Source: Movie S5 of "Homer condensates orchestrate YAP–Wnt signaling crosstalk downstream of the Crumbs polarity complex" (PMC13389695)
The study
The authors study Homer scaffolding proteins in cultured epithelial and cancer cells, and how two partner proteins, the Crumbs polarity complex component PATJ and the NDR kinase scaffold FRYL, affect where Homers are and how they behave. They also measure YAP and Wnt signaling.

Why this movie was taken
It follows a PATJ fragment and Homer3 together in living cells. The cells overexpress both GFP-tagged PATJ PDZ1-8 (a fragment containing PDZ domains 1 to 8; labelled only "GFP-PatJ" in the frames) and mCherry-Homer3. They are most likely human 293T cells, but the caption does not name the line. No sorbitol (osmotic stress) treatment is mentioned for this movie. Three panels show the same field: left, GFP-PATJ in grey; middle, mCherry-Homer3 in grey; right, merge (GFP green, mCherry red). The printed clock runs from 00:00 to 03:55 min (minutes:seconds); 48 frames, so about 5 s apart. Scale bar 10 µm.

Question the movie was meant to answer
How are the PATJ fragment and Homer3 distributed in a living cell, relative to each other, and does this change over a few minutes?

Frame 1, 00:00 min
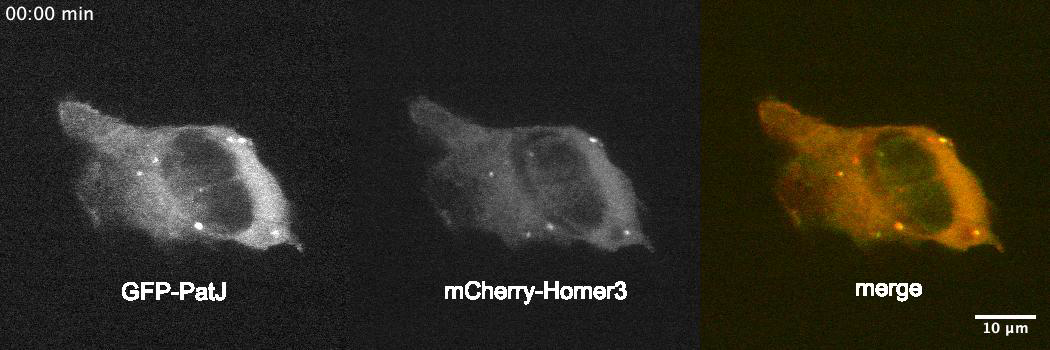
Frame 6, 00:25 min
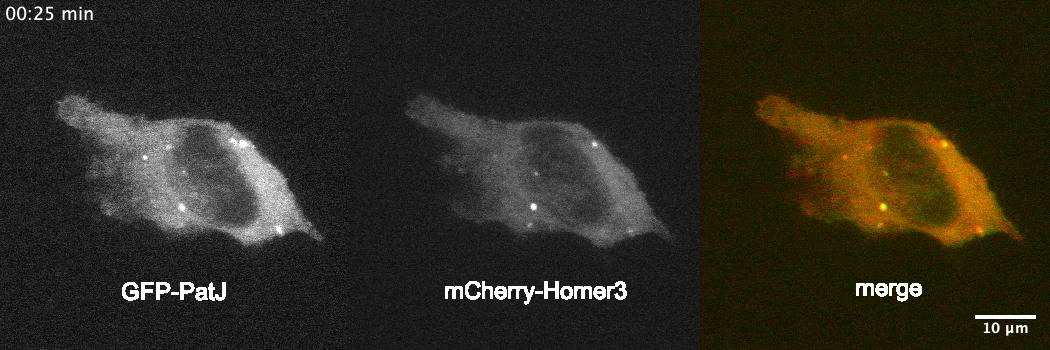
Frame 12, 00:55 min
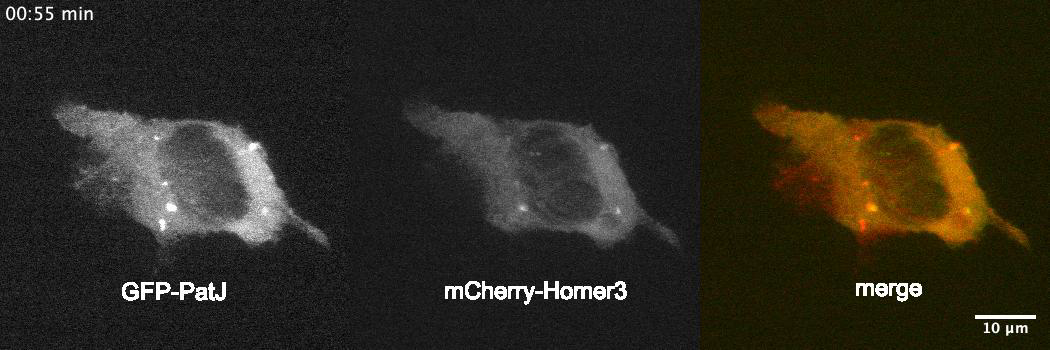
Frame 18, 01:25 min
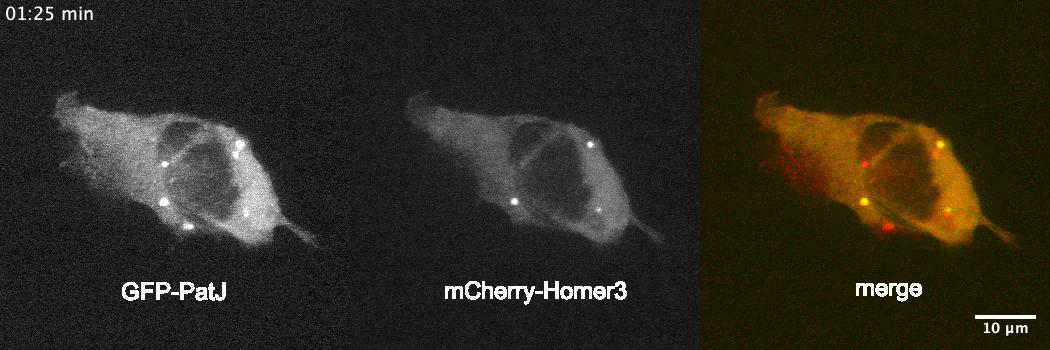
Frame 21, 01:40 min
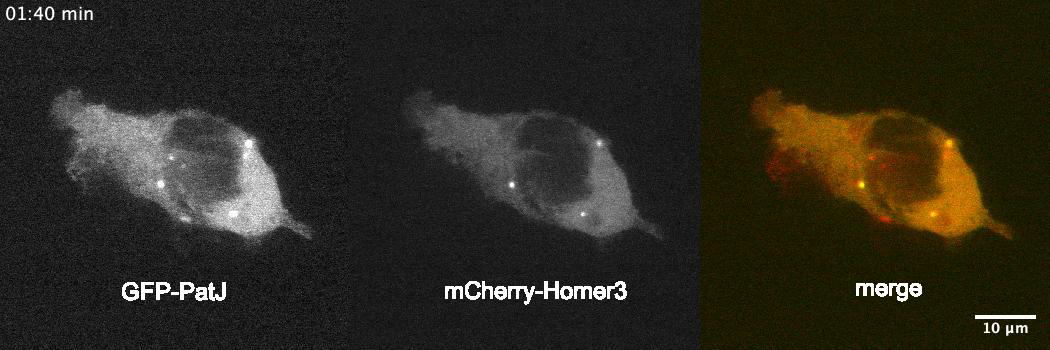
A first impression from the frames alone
A PATJ-rich, Homer3-poor body stays paired with a Homer3-rich body for minutes, then separates without mixing. Seen: PATJ repeatedly resolves two touching puncta at this edge (for example 00:10, 00:40, 01:25, 02:00, 02:30) while Homer3 marks mainly the outer one. At 03:30 two PATJ puncta lie apart over the nucleus and only one has detectable Homer3; the PATJ-rich neighbour is faint but present at 03:45. Inference: PATJ PDZ1-8 may form a second cluster type, through other PDZ ligands or on membrane, that docks to Homer3 bodies without exchanging content. A depth difference combined with a channel offset could hide weak Homer3.

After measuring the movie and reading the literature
Paired protein droplets differ; colour labels conflict
In one filmed cell, two small protein bodies kept different contents for about three minutes while staying about two micrometres apart, but the merge colours contradict the panel labels, so it is uncertain which of the two proteins the single-label body contains.

The decisive tests are missing: no raw channels, no PATJ-alone movie, no lysosome marker. What follows concerns one pair of bodies in one cell.

The pair is real. In 30 of the first 35 frames an inner body is bright in the left panel beside an outer body bright in both. Its right-panel signal equals random cytoplasm and does not rise with time. Timing or focus would have to hide one label repeatedly while a neighbour stayed bright, which is unlikely. The two also tend to move together: their steps correlate (r=0.51 and 0.79, 24 steps), unlike a third body's (0.06 and 0.23, 22 steps), although picking the inner body near the outer helps this result.

Two parts of the description fail. Centres average 2.36 µm apart, for bodies about 1 µm wide, so contact is rarely visible. Nor is a late separation seen: 2.35 µm at 03:30 and 2.70 µm at 03:45 lie within the earlier range. Whether this is still the same pair is inferred across a 4.7 µm jump.

Identity is the larger problem. The panel named GFP-PatJ is the merge's red channel, and the panel named mCherry-Homer3 its green channel, in 24 of 24 frames tested. Either names or colours were exchanged.

Biology leans towards exchanged names. Homer3 forms droplets alone. PATJ PDZ1-8 that cannot bind Homer is largely diffuse while Homer3 foci remain. In S5, 21 of 143 left spots lack right signal, against 0 of 179 in reverse, as expected if the left label is the scaffold. Against this, the left panel is noisier, as GFP is in Movie S3; the vertical channel offset disagrees; and S3 is not one-sided with the same Homer3 (15 of 280 red-only, 22 of 389 green-only). Other tests were undecided. I put exchanged names at about 60%.

On that reading, left-only bodies are Homer3 with little PATJ, or acidic compartments where mCherry outlasts GFP. Stable composition would not be surprising, because Homer3 barely recovers after bleaching in these droplets, though it recovers about half in stable lines. Homer3-rich spots also sit beside FRYL droplets in Fig. 5B and Movie S3.

The text read describes shared PATJ-Homer3 droplets and mentions neither unlike pairs nor the colour conflict. A second PATJ cluster type docked to Homer3 bodies is therefore not supported, though not excluded. The useful outcome is practical: check the raw channels of Movie S5 before naming either label.

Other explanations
Label question (exclusive): names exchanged about 60%; merge colours wrong and grey labels right about 40%. Under either, the body itself needs explaining.
1. Grey labels right: PATJ-rich, Homer3-low bodies. For: panel names, noise. Against: PATJ 1-8 unable to bind Homer is largely diffuse (Fig. S10B); 0 of 179 right-only spot-frames, although Homer3 readily forms foci alone. Part of this 40% is endosomal or aggregated GFP, so a true second PATJ cluster type is about 13%.
2. Left is mCherry and left-only bodies are acidic compartments where mCherry persists and GFP is quenched: about 20% overall, within the exchanged-names 60%. For: mCherry resists acid quenching and persists in lysosomes (PMC3931630). Against: no measurement; no marker.
3. Depth, chromatic offset or time lag hiding right signal: about 5-10% for the persistent pair. For: micrometre steps between frames, so isolated left-only spots may arise so. Against: about 30 resolved frames with right signal near zero beside a bright neighbour; one-sidedness.
4. Display stretch: the left panel is stretched more, so a low nonzero right content cannot be excluded; true absence is not shown.

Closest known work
Nearest: PMC13389695 (source, opened): same constructes, Homer3 foci lacking PATJ when the binding motif is mutated, and Homer3-rich bodies beside FRYL droplets. Differs: it describes no unlike pair with wild-type PATJ PDZ1-8. Left as new: one unlike pair moving together for about three minutes, and the label conflict.
PMC9674336 (opened): PALS1-PATJ clusters segregate from aPKC-PAR6 clusters at epithelial junctions; endogenous proteins, no Homer examined in the passages read.
PMC3931630 (opened): mCherry persists in lysosomes; a possible red-only artefact.
PMC7918469, PMC9931050 (not opened): theory of multilayered or immiscible condensates. PMC10322149 (not opened): reconstituted postsynaptic condensates with Homer.

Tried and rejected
Acquisition-lag regression to identify channels: slopes near zero, undecided. Lamella and nucleus ratios: vary between frames, undecided. Channel offset: horizontal supports exchange, vertical does not. A first S3 count of 26% red-only used a loose threshold; noise-matched thresholds gave 15 of 280 red-only and 22 of 389 green-only, so S3 does not support one-sidedness. First detection list included printed text and was discarded. Exchange over time: no trend. An earlier draft put the exchange at about 70% and said the inner body 'may well be Homer3'; reduced after weighing the S3 symmetry, noise and vertical offset.

